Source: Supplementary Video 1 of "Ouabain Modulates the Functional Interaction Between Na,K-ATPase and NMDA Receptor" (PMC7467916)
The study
The authors use cultured rat hippocampal neurons (from E18.5 embryos, 21–24 days in culture) to test whether low concentrations of ouabain, a ligand of the Na,K-ATPase, affect NMDA receptor calcium signals.

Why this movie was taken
It accompanies the description of the microfluidic pipette used to apply solutions to one neuron, so that indirect network effects can be excluded. A neuron transfected with the calcium sensor GCaMP6f (greyscale, brighter when calcium rises) is filmed by widefield microscopy in Mg2+-free Krebs buffer at about 37 °C. The pipette is centred next to the soma to reach the soma and proximal dendrite. In the general protocol, imaging is at 1 Hz, with 2 min of baseline before 20 s local applications, typically 10 µM NMDA with or without 10 nM ouabain. Which solutions were used in this movie, and when, is not stated. Single panel; no clock or scale bar; many frames in the file are repeats.

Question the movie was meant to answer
Does calcium in a single neuron change during local application from the pipette, and if so when, where and for how long?

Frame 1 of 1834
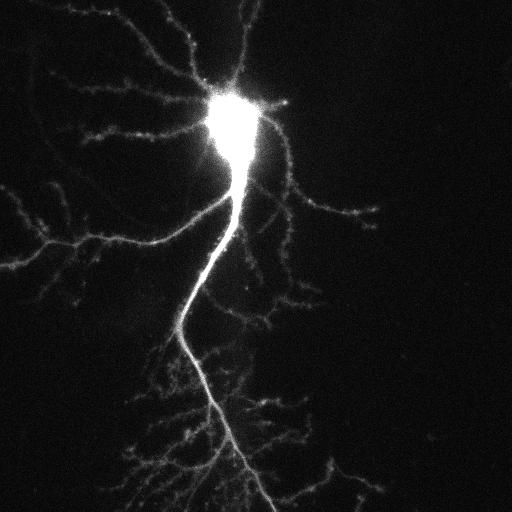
This is a mature hippocampal neuron, probably pyramidal: one thick, apical-like dendrite leaves the soma and branches into a distal tuft, while thinner dendrites radiate from the other side. Small protrusions along many branches look like spines, which in such neurons carry most excitatory synapses. NMDA receptors there, and outside synapses, admit calcium and sodium when agonist and co-agonist bind. Magnesium normally plugs their pore at rest, so in this Mg2+-free buffer NMDA can open them without prior depolarization. Depolarization may then recruit voltage-gated calcium channels, while pumps and the Na+/Ca2+ exchanger clear the calcium. The exchanger relies on the sodium gradient kept by the Na,K-ATPase, ouabain's target, which is one way the pump could shape NMDA responses. Local delivery to the soma and proximal dendrite tests whether this cell responds directly, without its network.

The neuron appears intact, with smooth, continuous dendrites and no swelling or beading. GCaMP6f outlines the whole arbor, but one frame cannot establish resting calcium: the brilliant soma and thick dendrite also reflect their volume and sensor content. Because the soma is already saturated on display, rises there could be hidden, so the thin dendrites will be the more reliable reporters. No response can be judged yet.

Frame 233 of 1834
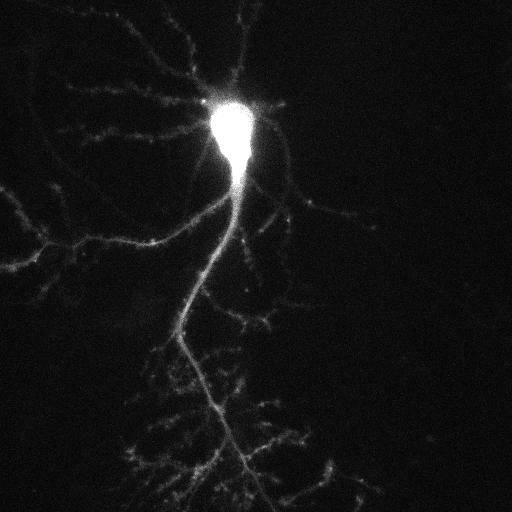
NMDA from the pipette raises calcium directly and locally in this neuron. While the NMDA caption is on, from frame 181 to about 200, the soma fills and the dendrites leaving its upper pole and the first stretch of the curved dendrite beside it climb to about four times their earlier brightness, with spines standing out, and stay raised. They are dim again by about frame 209. If the caption marks the protocol's 20 s application, a frame is about a second and the response lasts about as long as the agonist. The apical trunk and tuft rise only briefly, near frame 189, then dim while the proximal signal persists. Such a local plateau fits NMDA receptors opening where agonist arrives, rather than a cell-wide spike burst; the short distal rise is probably coincident synaptic activity or local depolarization.

Before NMDA, calcium fell slowly across the arbor, halving over roughly 25 to 40 frames in the dendrites and more slowly in the soma. A brief trunk and tuft rise after NMDA, at frame 221, was gone four frames later, so the first frame was probably the tail of a longer calcium load, perhaps an unseen earlier stimulus, rather than of one burst. Scattered spine-sized spots also lit up in many branches, probably synaptic input through unblocked NMDA receptors. The trunk, left branch and tuft are up again now with no proximal plateau, which looks like ongoing synaptic activity.

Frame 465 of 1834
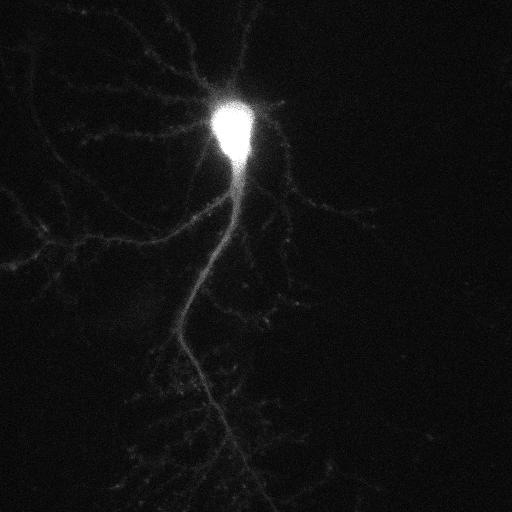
The neuron sustains a local calcium plateau with NMDA alone, but not clearly with NMDA+ouabain. When the NMDA+ouabain caption appears, at frame 301, the soma, dendrites, trunk and tuft brighten together, but the probable axon, a long thin spine-free process, had already lit up just before it, and the whole rise collapses by frame 313 with the caption still on. Similar arbor-wide rises recur without a caption, at frames 325, 341 and 349. The rise during the caption is therefore probably a network burst that overlapped the application; only a slight elevation near the soma remains for the rest of it.

With NMDA alone, from frame 421, the trunk and tuft surge first but are nearly dim within about 12 frames. The soma, upper dendrites and curved dendrite stay four to five times brighter than before for about 20 frames, then fall sharply. The sustained part is thus still confined to the pipette's reach, and the distal surge probably reflects depolarization or coincident synaptic input.

The missing plateau with ouabain would fit a damped NMDA response. In rat, ouabain half-inhibits the α3 pump near 7 nM but α1 only near 48 µM (PMC12466959), so nanomolar doses should act mainly on α3. One sequence cannot separate ouabain from variability or from a difference in delivery between solutions. The arbor is now dim and unbeaded, so clearance still works.

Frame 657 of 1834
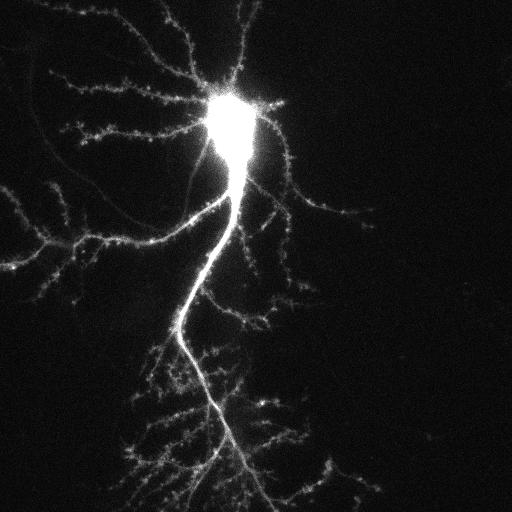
The neuron receives another NMDA+ouabain application in this interval and again shows no sustained local response. With the caption on, from frame 541, calcium jumps at frame 545 through the soma, dendrites, trunk, tuft, probable axon and faint distant fibres, and most of it is gone four frames later. The curved dendrite is close to its usual level before the caption disappears. That brief, cell-wide course fits a network burst far better than agonist acting for the whole application.

Around it, the neuron's own activity repeatedly drives equally wide rises without a caption, at frames 497, 513, 613, 625, 649 and 657 among others. Such events fit spontaneous bursts: glutamate arrives at many synapses, NMDA receptors freed of magnesium pass calcium, and spikes probably add entry through voltage-gated channels. In Mg2+-free hippocampal cultures the extra firing needs glutamate receptors and sodium channels (PMC8167095). The bursts differ in make-up. At frame 625 the axon and distant fibres are brightest while the tuft lags; now, at frame 657, the trunk and tuft are at their brightest and the axon is faint. The arbor dims between the last two rises, so they are separate bursts, perhaps with different shares of spiking and dendritic input, or caught at different moments.

These rises make trunk and tuft calcium a poor marker of the applications. The near-complete falls between bursts show that clearance still works.

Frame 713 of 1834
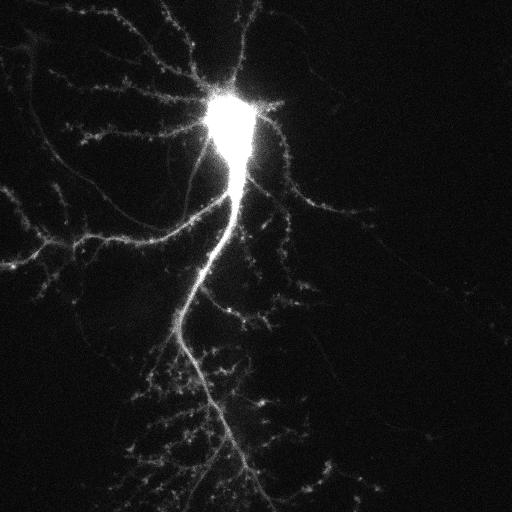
Local NMDA again raises calcium mainly in the part of the neuron the pipette reaches. The preceding burst clears and the soma falls partly below saturation soon after the caption appears. The soma, the dendrites from its upper pole and the spiny curved dendrite then brighten to nearly four times their earlier level and hold there, while the apical trunk, its left branch and tuft stay dim. Only one brief rise, at frame 673, also reaches the left branch, the probable axon and faint distant fibres, and it is gone four frames later. This is the cleanest evidence so far for direct receptor activation, with a short volley of spikes near its onset.

The plateau starts about ten frames after the caption and outlasts it by more than ten, then collapses in the thin dendrites between frames 693 and 697. Its length of about 20 frames matches an application that reached the cell late, better than slow clearance. The soma stays bright longer, as expected from its lower surface-to-volume ratio.

Now, without a caption, calcium is up across the arbor. The thin, spine-free process and faint distant fibres light up again, supporting axonal identity, at least for the former, and a spontaneous spike burst. Spikes open axonal calcium channels, which the NMDA plateau itself did not engage.

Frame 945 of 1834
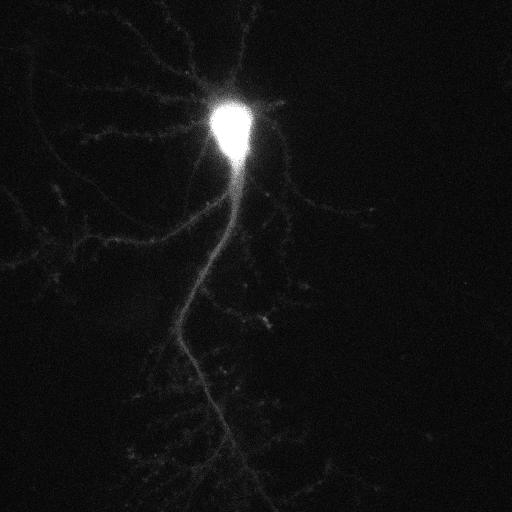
Ouabain again coincides with a weaker NMDA response, and the neuron responds strongly once NMDA comes alone. After a burst at frame 769 clears, NMDA+ouabain raises calcium only slightly in the soma and proximal dendrites, and it stays slight throughout the caption, frames 781 to 800. About six arbor-wide bursts follow without a caption. Then, with NMDA from frame 901, the soma, upper dendrites and spiny curved dendrite hold about three times their earlier level for about 20 frames, so neither rundown nor bleaching explains the weaker response.

Simple pump block should load sodium, slow exchanger-driven clearance and raise calcium, so damping would suggest that ouabain-bound pumps restrain NMDA receptors or speed extrusion. In rat cortical neurons, subnanomolar ouabain also reduces NMDA-evoked calcium, with local pump-receptor coupling and faster Na+/Ca2+ exchange both proposed (PMC10417153). A difference in delivery between solutions remains possible.

As the NMDA caption appears, a burst also fills the trunk, left branch and tuft, and the axon lights up at frame 905. All of these dim by frame 917 while the proximal dendrites stay bright. The spikes could be triggered by local depolarization or belong to the network burst. Calcium has now cleared, leaving a few small spots, probably isolated synaptic input.

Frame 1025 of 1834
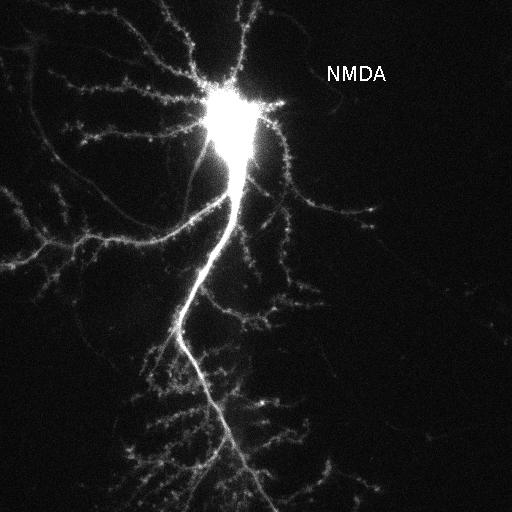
The neuron now answers NMDA with its largest visible rise of this stretch, soon after a spontaneous burst. Calcium first creeps up in the soma and apical trunk without a caption, perhaps from sparse spikes. It then rises across the arbor and in the probable axon and faint distant fibres, as expected for spikes during network activity, and partly clears before NMDA appears.

During NMDA, the soma and spiny proximal dendrites brighten well beyond the burst, but so do the trunk, left branch and tuft. The probable axon lights up too, yet looks no brighter than in the burst. Spiking alone therefore seems an incomplete explanation: NMDA receptors probably add dendritic calcium near the pipette, while depolarization or coincident synaptic input carries the response outward. Residual calcium from the burst may add to it.

This strong response shows that the neuron remains responsive after the earlier ouabain exposures, but background activity makes its size a poor measure of receptor gain.

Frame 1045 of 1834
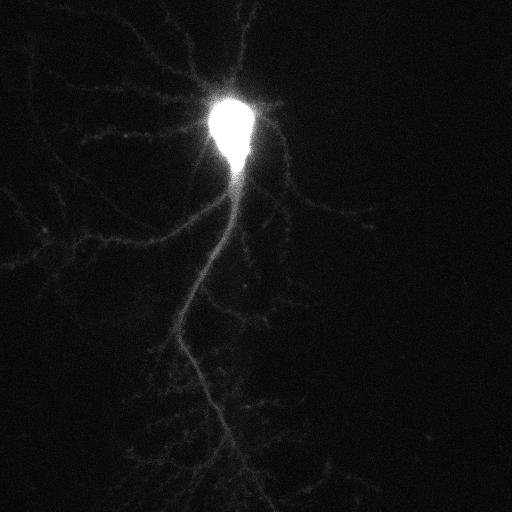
The neuron's response to NMDA now separates into a sustained local part and brief arbor-wide rises on top of it. With the caption still on, calcium falls in the trunk, left branch, tuft and probable axon, surges once more through all of them, then falls again. The soma, upper dendrites and first stretch of the spiny curved dendrite stay raised throughout.

Calcium extrusion can therefore clear the distal arbor while agonist is present. The persistent proximal signal suggests continued entry through NMDA receptors that desensitize only partly. The wide surges are probably spike or network bursts, perhaps helped by local depolarization, so the large rise in the previous note is better read as a burst added to the local response than as NMDA's effect alone.

The proximal rise briefly outlasts the caption, then these dendrites dim sharply, consistent with agonist washout and clearance. The soma stays saturated, so its recovery cannot be judged, but the unbeaded dendrites show no sign of excitotoxic damage.

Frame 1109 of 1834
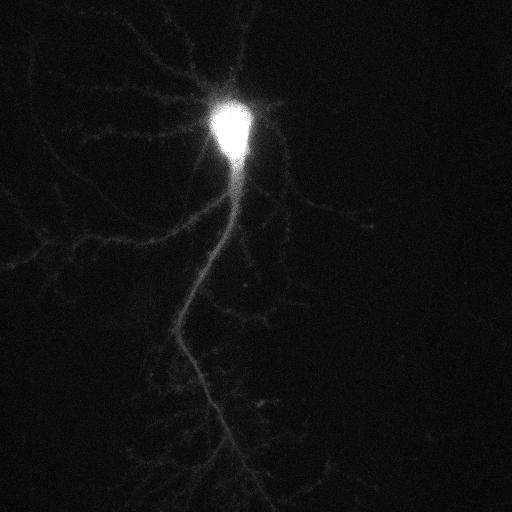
The neuron clears NMDA's calcium and then fires two spontaneous arbor-wide bursts, near frames 1053 and 1085, with no solution caption showing. Each fills the soma, trunk, spiny dendrites and tuft and lights the probable axon strongly, as expected for spikes with synaptic glutamate input. Each is over in the thin dendrites four frames later, unlike the plateau held during NMDA.

Between bursts the soma's saturated area contracts, which means calcium fell in the cell body, not that the cell shrank. The soma first falls well below its NMDA level after the first burst and reaches its lowest level near frame 1101. Pumps and exchangers therefore still work after repeated NMDA and ouabain. Somatic calcium then rises slightly while most thin dendrites and the axon remain dim; a few sparse spikes or weak synaptic drive could explain this.

Spine-sized spots come and go singly, one on the left branch early and another in the tuft near frame 1100. They are probably isolated synaptic inputs whose calcium stays in or near the spine. The cell is quiet at this moment, but with bursts this frequent any baseline is short.

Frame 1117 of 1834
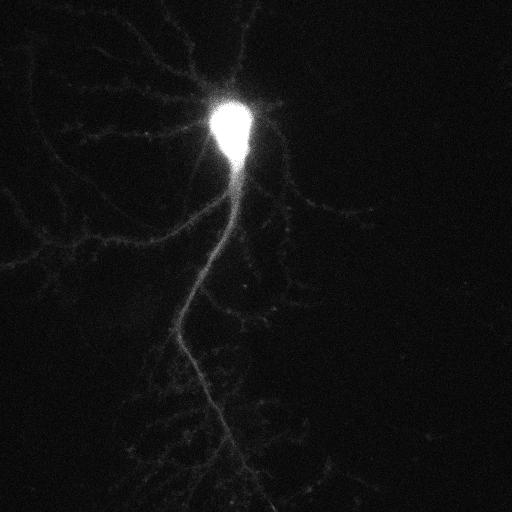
The neuron fires another spontaneous burst, with no solution caption showing. Calcium rises abruptly through the soma, spiny dendrites, trunk and tuft, then falls almost as quickly, without the sustained proximal plateau seen during NMDA. The brevity and reach fit a volley of spikes with synaptic glutamate input, after which pumps and exchangers quickly regain control.

The long, smooth process lights up along its length, as do faint distant fibres. In this burst it can be followed back through a tight bend to a thin process leaving the soma beside the trunk, which strengthens its identification as this cell's axon and points to spikes opening axonal calcium channels.

Thin dendrites and axon are now nearly back to their previous level, while the soma and trunk stay slightly higher, as their slower clearance predicts. The quiet baseline I described last time was therefore brief: an NMDA application now would start from small residual calcium in the soma and trunk.

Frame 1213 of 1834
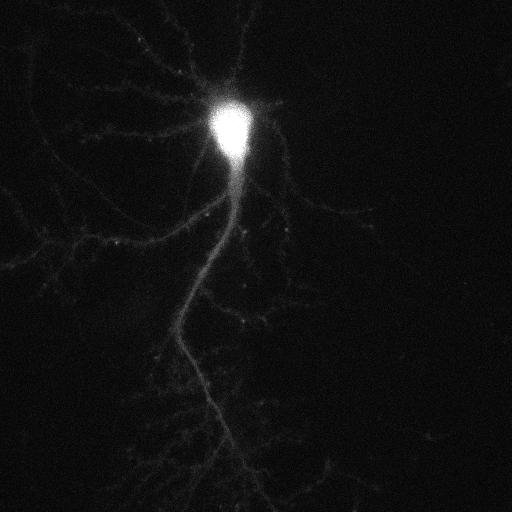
The neuron again gives only a modest calcium rise to NMDA+ouabain, this time from a low baseline. A small burst at frame 1125, which also lights the axon, has cleared, and just before the caption the soma falls further below display saturation than at any earlier point. During the application, from frame 1141, the soma saturates again and the trunk brightens slightly; the upper and curved dendrites rise at most to about 1.8 times their earlier level and are almost back before the caption goes. NMDA alone held them at three to five times. Small spots appear on upper dendrites and in the tuft, probably synaptic inputs, while the axon barely changes. Without NMDA alone from an equally quiet start, variability remains possible.

Afterwards the soma rises and falls in small steps rather than declining smoothly, and one faint event near frame 1193 reaches the trunk, several spines and, weakly, the axon. Sparse spikes and weak synaptic volleys could explain this. The repeated falls show that clearance is not obviously blocked. Scattered spine-sized spots now light up on several dendrites without a cell-wide burst. They are probably isolated synaptic inputs, which would mean that calcium entry at individual spines persists after this ouabain exposure.

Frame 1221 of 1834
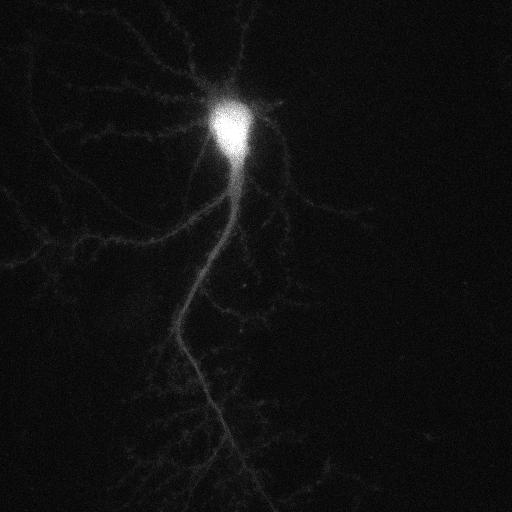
The neuron fires another arbor-wide burst without a solution caption, about 80 frames after its NMDA+ouabain exposure began. Calcium jumps together in the soma, trunk, left branch, tuft and their spines. The smooth axon and faint distant fibres light up too, the axon more strongly than in any burst so far, so a spike volley with synaptic glutamate input explains the event better than residual agonist, which should favour the proximal dendrites. The response is far larger than the rise during NMDA+ouabain. The cell can therefore still fire and admit calcium strongly, and neither lost excitability nor sensor limits readily explain that small rise. It does not test whether ouabain was damping NMDA receptors, because voltage-gated channels probably contribute and the drug may have washed away.

Four frames later calcium has cleared almost completely from dendrites and axon, and most of the isolated spine spots are gone, as expected for transient inputs. Part of the soma falls below saturation, to about the level it touched shortly before the burst, so extrusion returns the cell to its usual quiet range without visible impairment.

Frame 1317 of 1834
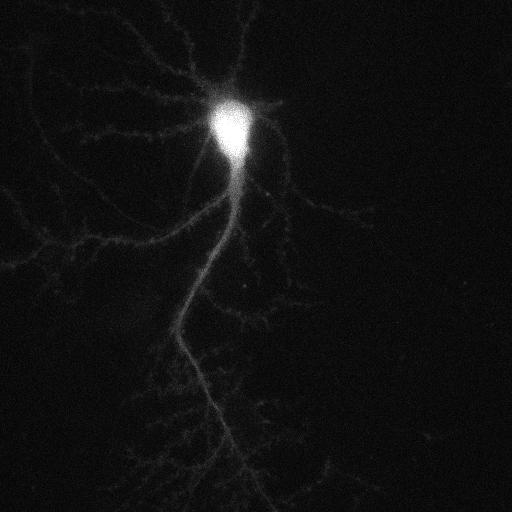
The neuron shows no detectable local plateau during this NMDA+ouabain application, and brightens more through its own activity. With the caption on, from frame 1261 to about 1280, the upper and curved dendrites stay at their resting brightness at every moment sampled, and only the soma flickers around saturation, as it does between applications. This is the weakest response so far. It extends the pattern of damped NMDA responses with ouabain, though agonist that failed to reach the cell would look the same.

Before the caption, spine-sized spots and small somatic rises came and went, probably synaptic input with some spiking. Just after it, the soma saturates while thin dendrites stay dim, either a slight late response or a separate spike-driven rise. A larger event near frame 1301 fills the trunk, left branch, tuft and many spines, while the axon brightens less. That points to strong synaptic input through unblocked NMDA receptors, with some spikes, rather than residual agonist near the soma. Bright spine spots follow near frame 1309 on the curved dendrite, upper dendrites and trunk branches.

Calcium is now back near its low level. Receptors at synapses therefore probably still work, and clearance remains effective after repeated ouabain.

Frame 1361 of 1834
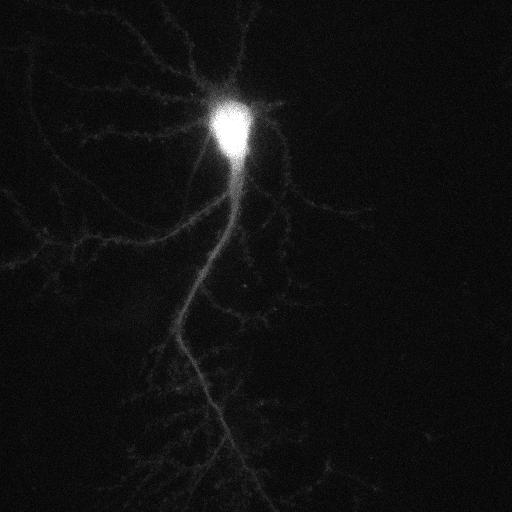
The neuron fires two of its strongest spontaneous bursts in this short interval, near frames 1321 and 1357, with no solution caption showing. Each fills the soma, every dendrite, the tuft and its spines, and lights the axon and faint distant fibres brightly. The two look almost identical in size and reach, which fits a spike volley spreading through the whole arbor together with synaptic glutamate. Four frames later the thin dendrites and axon are almost dark again, and no plateau remains near the soma, unlike during NMDA. The soma recovers a little more slowly, as its larger volume predicts.

The first burst comes about 60 frames after the NMDA+ouabain caption appeared, so the cell and its network remain fully able to fire and to admit calcium.

Between the bursts, the soma rises and falls around display saturation while thin dendrites and axon change little; one small rise near frame 1329 also reaches the trunk. Sparse spikes could explain this, since thin processes clear sooner and their brief rise may be missed. The soma can therefore brighten alone without agonist, so the similar soma-only signal around the last NMDA+ouabain application need not be a drug response. Repeated returns to a low level show that clearance still works.

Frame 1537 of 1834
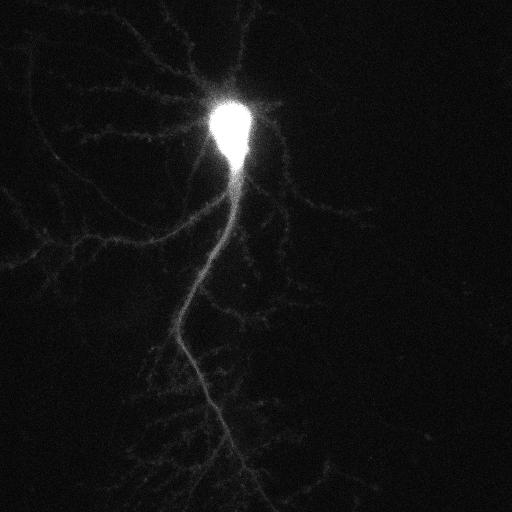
The neuron answers NMDA alone with a strong local rise, this time from a quiet start. A few frames after the caption appears, at frame 1381, the soma saturates and calcium fills the upper dendrites and the spiny first stretch of the curved dendrite to about three times their earlier brightness. They hold there for about 20 frames, while the curved dendrite's farther part, the tuft and the axon stay dim and the trunk barely changes. This fits direct NMDA-receptor entry within the pipette's reach. Only near the end do the trunk and axon rise a little, probably a few spikes. The plateau outlasts the caption briefly, then collapses. It supplies the quiet-start comparison missing after the NMDA+ouabain applications, and strengthens the case for ouabain damping, although a difference in delivery between solutions could still contribute.

The soma then falls back to its low level within a few frames of the dendrites, so clearance is brisk. After a quiet stretch, three spontaneous bursts, near frames 1477, 1497 and 1505, fill trunk, tuft, spines and axon, probably spikes plus synaptic glutamate, and the thin dendrites clear each time within four frames. The soma and trunk have now risen slightly while thin dendrites stay dim, a small new entry, perhaps from sparse spikes.

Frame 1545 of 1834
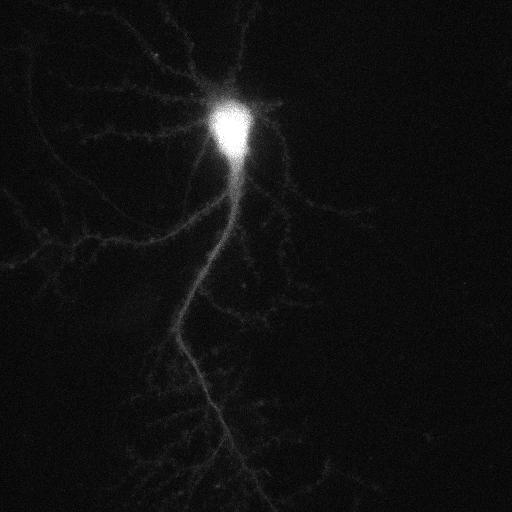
The neuron fires another spontaneous arbor-wide burst, with no caption showing, and then returns to its quiet level. Calcium fills the soma, trunk, tuft and spines, along with the axon, from its origin at the soma round its tight bend, and faint distant fibres. The axon is as bright as in the strongest earlier bursts, which again fits spikes combined with synaptic glutamate input.

Clearance is quick: four frames later the dendrites and axon are dim again, and the soma has fallen partly below saturation. That is lower than the small somatic and trunk rise just before the burst, but about the level the soma had a few frames earlier still. The small rise may therefore have been sparse spiking that led into this burst, and the fall afterwards shows extrusion restoring the usual quiet level rather than an undershoot. Nothing here requires the burst to silence the cell.

One spine-sized spot now lights up on an upper dendrite, probably an isolated synaptic input, so synapses stay active after the burst.

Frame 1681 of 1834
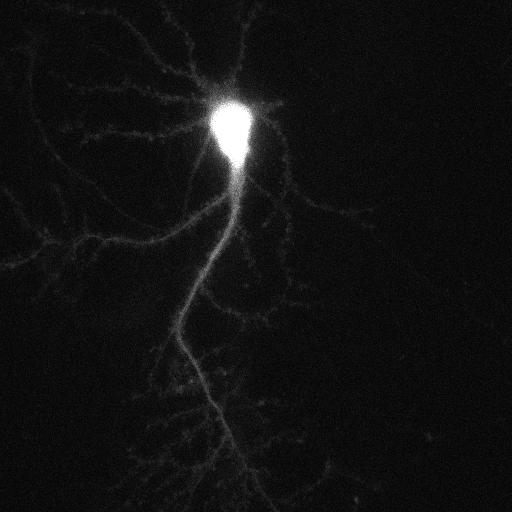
The neuron fires a clear arbor-wide burst near frame 1573 and several smaller events, then spends a long quiet stretch before calcium steps up again. No solution caption shows, so agonist need not be involved. The burst fills the soma, trunk, left branch, tuft and spines and lights the axon, as expected for spikes with synaptic glutamate input, and the thin dendrites clear four frames later. A smaller rise just after the previous burst, near frame 1549, and another near frame 1605 reach mainly the soma and trunk, with a weak axonal signal; these may be a few spikes each.

From about frame 1630 to 1660 the soma sits steadily below saturation and the dendrites stay dim, one of the quietest periods of the movie. Its stable level suggests that entry is low and balanced by extrusion. A moderate event near frame 1665 then reaches the trunk and tuft, and now the soma has jumped back to saturation with the base of the trunk brighter. Fast rise and quick fall fit brief spike-driven entry through voltage-gated channels.

The isolated spine spot on the upper dendrite has gone, as expected for a transient synaptic input. The repeated returns to the same floor show that extrusion still works.

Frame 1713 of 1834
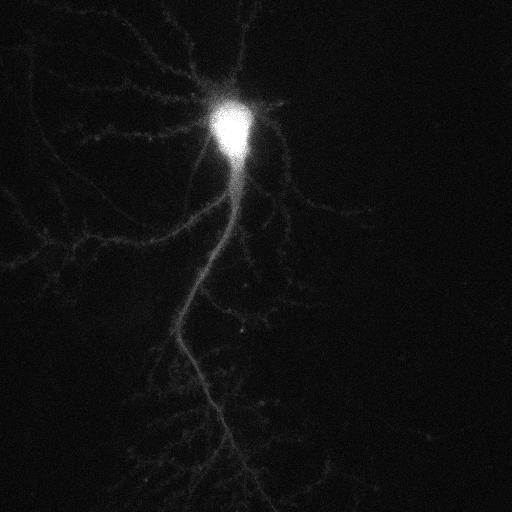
The neuron fires two strong spontaneous arbor-wide bursts in quick succession, near frames 1685 and 1709, with a smaller one between them, near frame 1693, and no solution caption showing. In the strong bursts, calcium fills the soma, trunk, left branch, tuft and spines, and the axon and faint distant fibres light up from a dim state, as expected for spike volleys with synaptic glutamate input. The two look nearly alike in reach and brightness, while the middle one is about half as bright in the axon and tuft. The network can thus re-ignite within a few frames of a strong burst, perhaps first with fewer spikes or fewer active synapses, so any pause from potassium currents, pump current or synaptic depression is brief.

Between bursts, thin dendrites and axon dim first while the soma and trunk recover more slowly, until the soma falls partly below saturation. After the last burst it does so again, to about the same level as before, so extrusion keeps pace with repeated firing. The small somatic step in my last note may have been sparse spiking that led into the first burst.

A few spine-sized spots, including one on the looping side branch of the trunk, remain or appear now, probably isolated synaptic inputs.

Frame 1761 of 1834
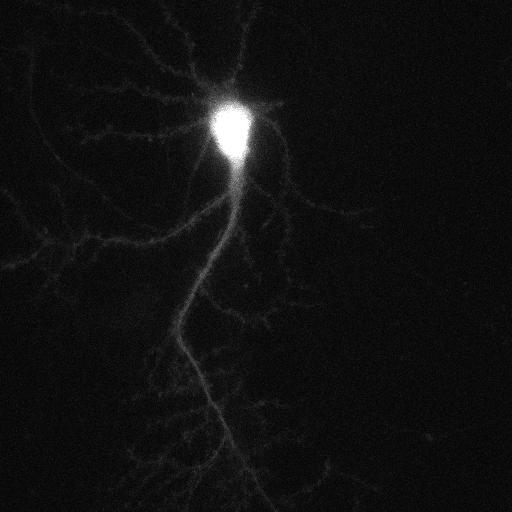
The neuron answers NMDA, captioned here as 100 µM, with a strong, sustained rise centred on the pipette's reach. It starts from a quiet baseline, the soma partly below saturation. Calcium then saturates the soma and trunk base, and fills the upper dendrites and spiny curved dendrite, this time out to its far tips. The trunk and left branch rise less, the tuft only slightly, and the axon stays dim, so direct NMDA-receptor entry explains this better than spiking. The dose is ten times the protocol's usual 10 µM, so stronger receptor activation or farther agonist spread could explain the wider reach, if earlier applications used that dose.

After the caption goes, calcium surges through trunk, tuft, spines, axon and faint distant fibres, probably a spike and network burst rather than NMDA spreading. Thin dendrites then clear quickly and remain unbeaded. The soma's saturated area contracts, so its apparent enlargement was glare rather than swelling, but it is still above its pre-application level, as slower somatic clearance predicts.

